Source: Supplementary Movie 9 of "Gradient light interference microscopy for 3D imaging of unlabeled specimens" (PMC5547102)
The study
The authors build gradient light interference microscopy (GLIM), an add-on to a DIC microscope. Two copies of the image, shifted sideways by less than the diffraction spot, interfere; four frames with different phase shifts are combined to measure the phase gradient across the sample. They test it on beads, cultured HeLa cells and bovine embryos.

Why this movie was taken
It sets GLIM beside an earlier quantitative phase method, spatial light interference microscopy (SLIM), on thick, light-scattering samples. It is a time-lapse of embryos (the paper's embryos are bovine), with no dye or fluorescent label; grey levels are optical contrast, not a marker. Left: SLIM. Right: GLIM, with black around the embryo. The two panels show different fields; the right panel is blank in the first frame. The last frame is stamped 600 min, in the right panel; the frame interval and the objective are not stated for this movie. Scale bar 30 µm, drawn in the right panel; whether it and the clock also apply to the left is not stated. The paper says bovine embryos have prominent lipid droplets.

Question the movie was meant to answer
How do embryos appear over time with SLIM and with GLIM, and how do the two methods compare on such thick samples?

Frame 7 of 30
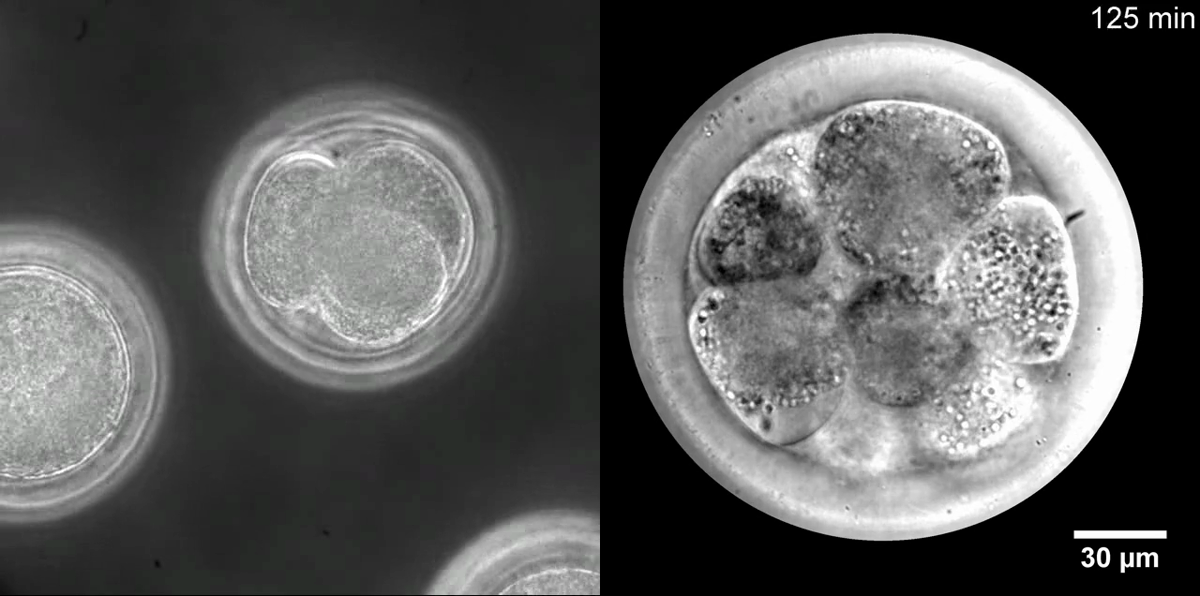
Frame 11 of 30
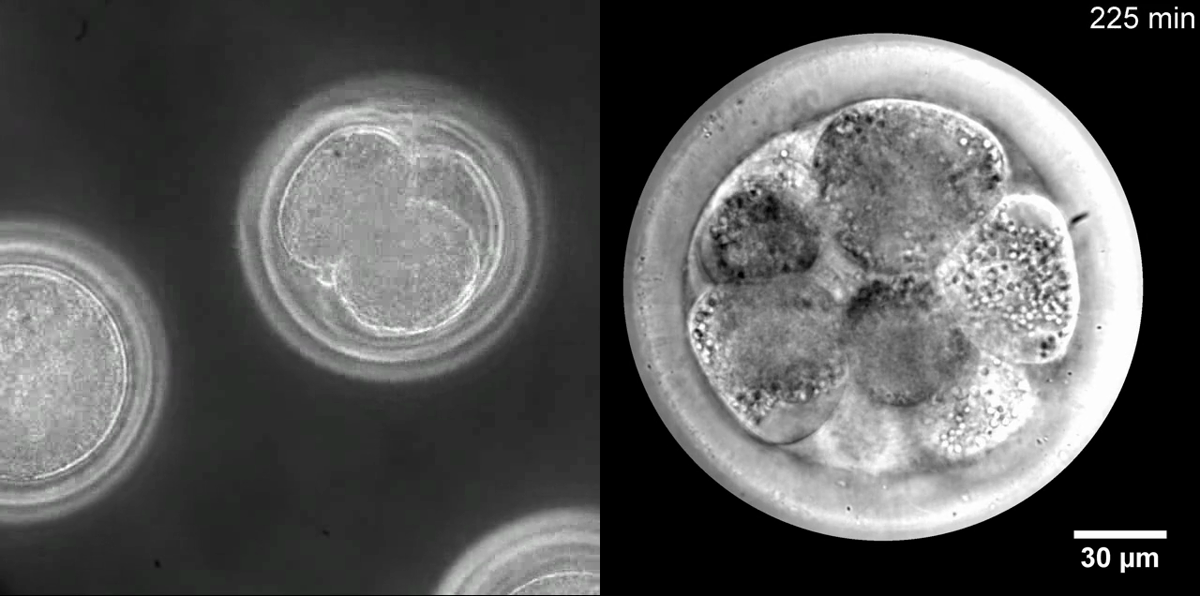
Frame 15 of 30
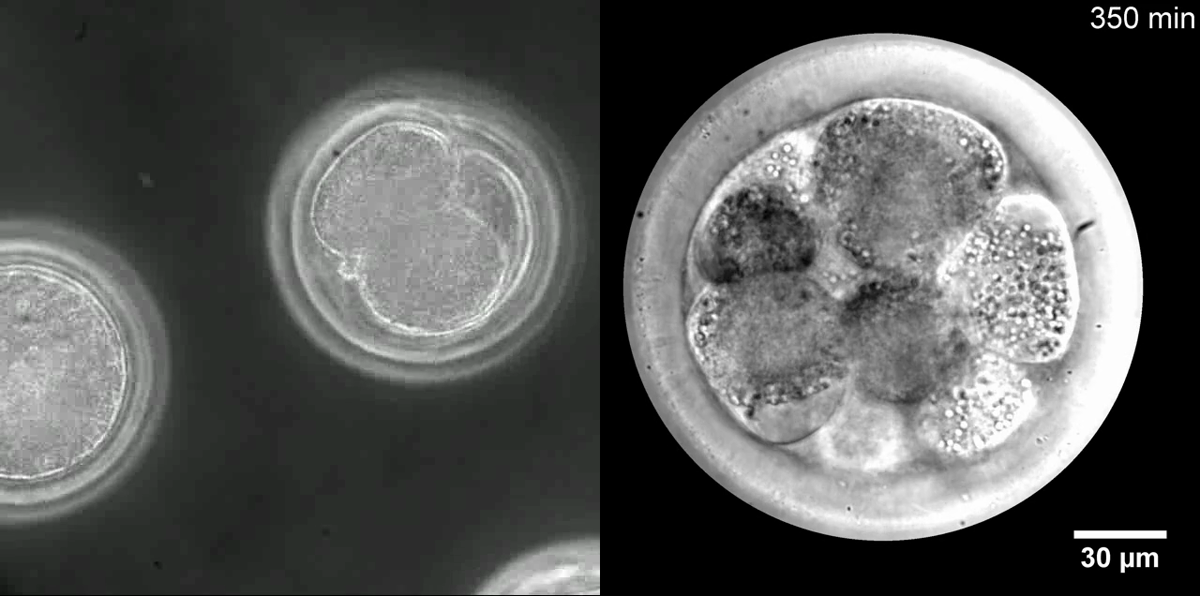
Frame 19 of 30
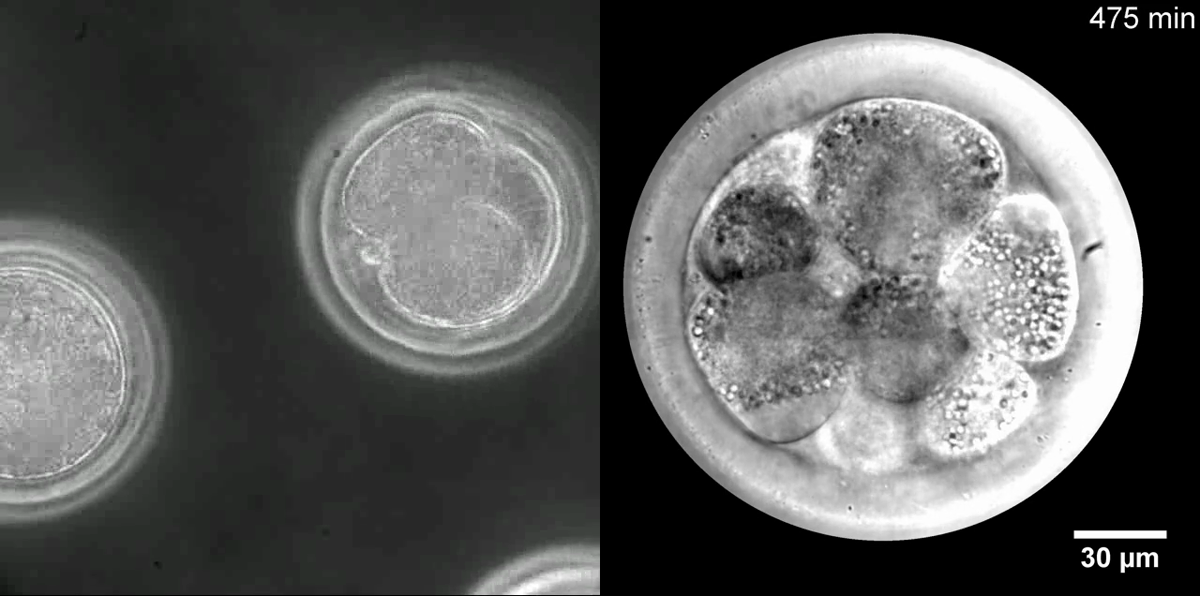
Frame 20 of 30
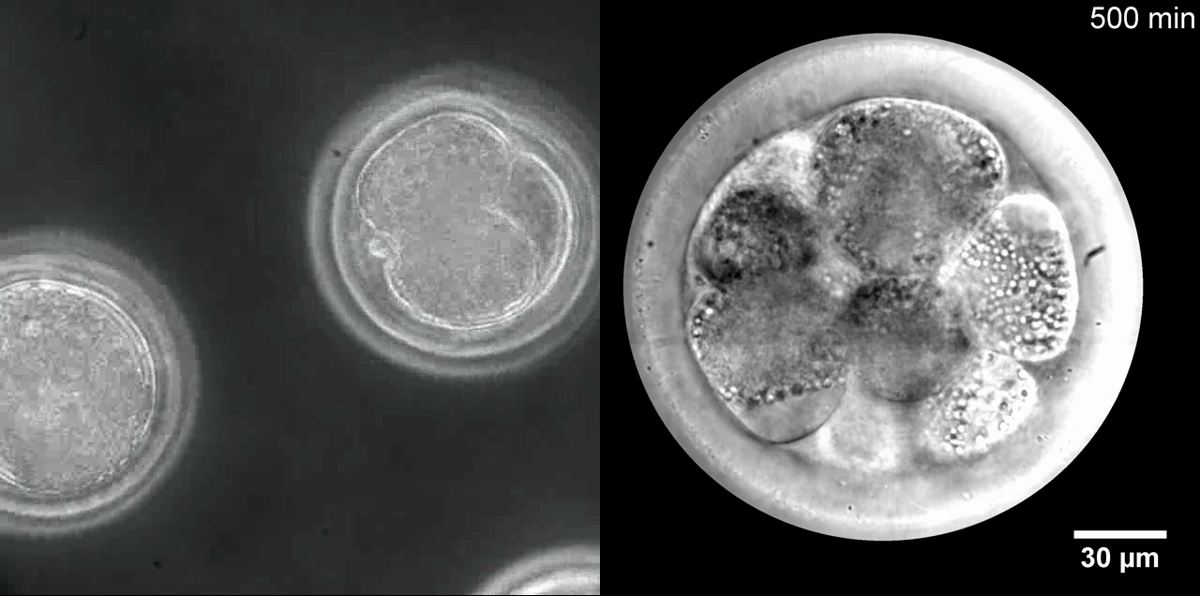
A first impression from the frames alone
Droplet-free crescent may be a bleb-like lobe or a separate thin body, not only a zone of cortical exclusion. Seen: droplets leave a zona-facing zone, then line up in a narrow row along a nearly straight inner edge. The crescent outside the row is smooth, sharply outlined and almost empty for hours, and it gives back only a little ground by 600 min. Inference: a diffuse actin gradient would more easily give a graded edge, like the one in the droplet-rich cell. A sharp chord with droplets stacked against it would also fit a membrane lifted off an old cortex (a large stable bleb), a droplet-poor lobe being pinched off, or an overlapping droplet-free fragment. These readings differ in meaning: normal polarity, fragmentation or early failure. The movie cannot separate them, and focus change could sharpen the row.

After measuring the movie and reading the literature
Cow embryo cell clears one side of droplets
In one cell of an early cow embryo, a smooth droplet-free crescent lasts for hours with fat droplets stacked along its edge; it looks more like a cleared part of the same cell than a bleb or separate body, but no membrane stain or depth scan tests this, and one cell of a second embryo shows a similar crescent.

The crescent is real, but what it is cannot be settled here. The tests that would decide, a depth scan through its edge, a membrane or actin stain, and follow-up of the cell, cannot be run on single-plane, unlabelled movies.

It appears in 1 of about 7 visible cells. Supplementary Movie 4 is a larger copy of the same embryo with all 25 time points. In the lower-left cell, droplets leave one flank and gather in a narrow row. The clear zone deepens from 5-7 µm in the first 50 minutes to about 12 µm at 500-575 min, then reads 9.4 µm at 600 min, with noise between. Its edge is sharp: texture falls about threefold within a micrometre. Zona position and overall sharpness are steady, though local tilt remains possible.

One detail of the first reading needs correcting. The zone lies about 78 degrees from the cell's outward direction, and droplets stay against the zona-facing membrane. That weakens ordinary apical polarity. A second crescent, in another embryo, lies at about 61 degrees, which is less clear-cut.

The first reader proposed a bleb, a pinched lobe or an overlapping body. The cell has one smooth outline without a neck, and its margin barely moves while the droplet front recedes. One droplet starts inside the crescent, moves about 9 µm and joins the row; being blurred early, it may have passed in another plane. Enlarged views show no separate line along the edge, yet a bright band lies there, and mixed profiles cannot exclude a thin sheet.

In Supplementary Movie 3, 1 of about 6 visible cells, first granular nearly to its margin, gains a clear corner, then a crescent with stacked droplets, inside one outline. A contrast or focus change lies near the onset. About 20 hours later it loses its outline, but neighbours without such a crescent collapse around the same time. The crescent is therefore not shown to predict failure, and the main movie ends before any fate.

My best reading, for these two cells only, is droplets and granules separating from clear cytoplasm inside an intact cell (about 60%), with a stable bleb next (about 14%). Cause and mechanism are untested.

The paper prints the crescent in Supplementary Fig. 8 without describing it; Figs. 4 and 5 and the embryo text do not mention it. The nearest paper opened describes the transient halo in human zygotes. What is left as new is a one-sided, hours-long clear flank in cleavage-stage cattle cells: a modest case.

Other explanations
Large stable bleb, membrane lifted from an old cortex (about 14%). For: sharp near-straight edge, empty content, bright band along the front. Against: no neck, slow growth over hours, outer margin moves only about 1-1.5 µm while the droplet front recedes (a check kymograph), and a droplet from inside rejoins the row, plane uncertain.
Normal apical polarity or actin exclusion (about 10%). For: surface cell, persistence, the crescent partly borders the space under the zona. Against: about 78 degrees off the radial axis and zona-facing membrane keeps droplets. Actin was not imaged; exact stage unknown.
Optical, tilt or focal-plane change (about 9%). For: single plane; a tilting cell could show another level. Against: steady sharpness and zona.
Separate overlapping fragment or lobe being pinched off (about 7%). For: smooth and empty. Against: shared outline, no second contour, no constriction, and the Movie 3 crescent develops within one outline.
None of the rivals is excluded.

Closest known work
Nearest opened: PMC8620661 (passages), human zygote cytoplasmic halo. Same: a peripheral zone clears as organelles condense inward, described as microtubule-organised. Differs: fertilisation stage, transient, granules redistribute, no droplet row. Left as new: a one-sided, hours-long clear flank with a droplet row in cleavage-stage bovine blastomeres, 2 cells.
PMC8836137 (passages): embryo fragments and blebs, some reabsorbed. Differs: membrane-bound extracellular bodies.
PMC10217358 (passages): bovine and porcine droplet content, number and size by stage; notes distribution may reflect metabolism. Differs: no droplet-free flank in the passages read.
PMC4920167 (passages): droplet clustering in live mouse oocytes and embryos. Differs: aggregate statistics, no clear crescent in the passages read.
PMC5945782 (passages): bovine lag phase and nuclear imaging; nothing on droplet clearing in the passages read.
PMC4650301 (not opened, abstract opening): actomyosin turnover and droplet recruitment in zebrafish; a mechanism lead only.

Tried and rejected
Automatic chord curvature: sign and radius jump between frames, so not used. Fringe profiles to prove or exclude a membrane: too mixed, and a bright band at the front is compatible with one. Automatic depth in Movie 3: the line missed the early corner and read 3 µm until frame 96, then 7-12 µm, so onset was taken from images. Radial test in Movie 3: about 61 degrees, hand-traced, less clearly lateral than 78 degrees. Other cells of the main embryo: patchier clear margins, no equally sharp chord. MOESM9: no usable internal droplet view. Nine literature searches found no bovine description among the results; abstract search cannot prove absence.

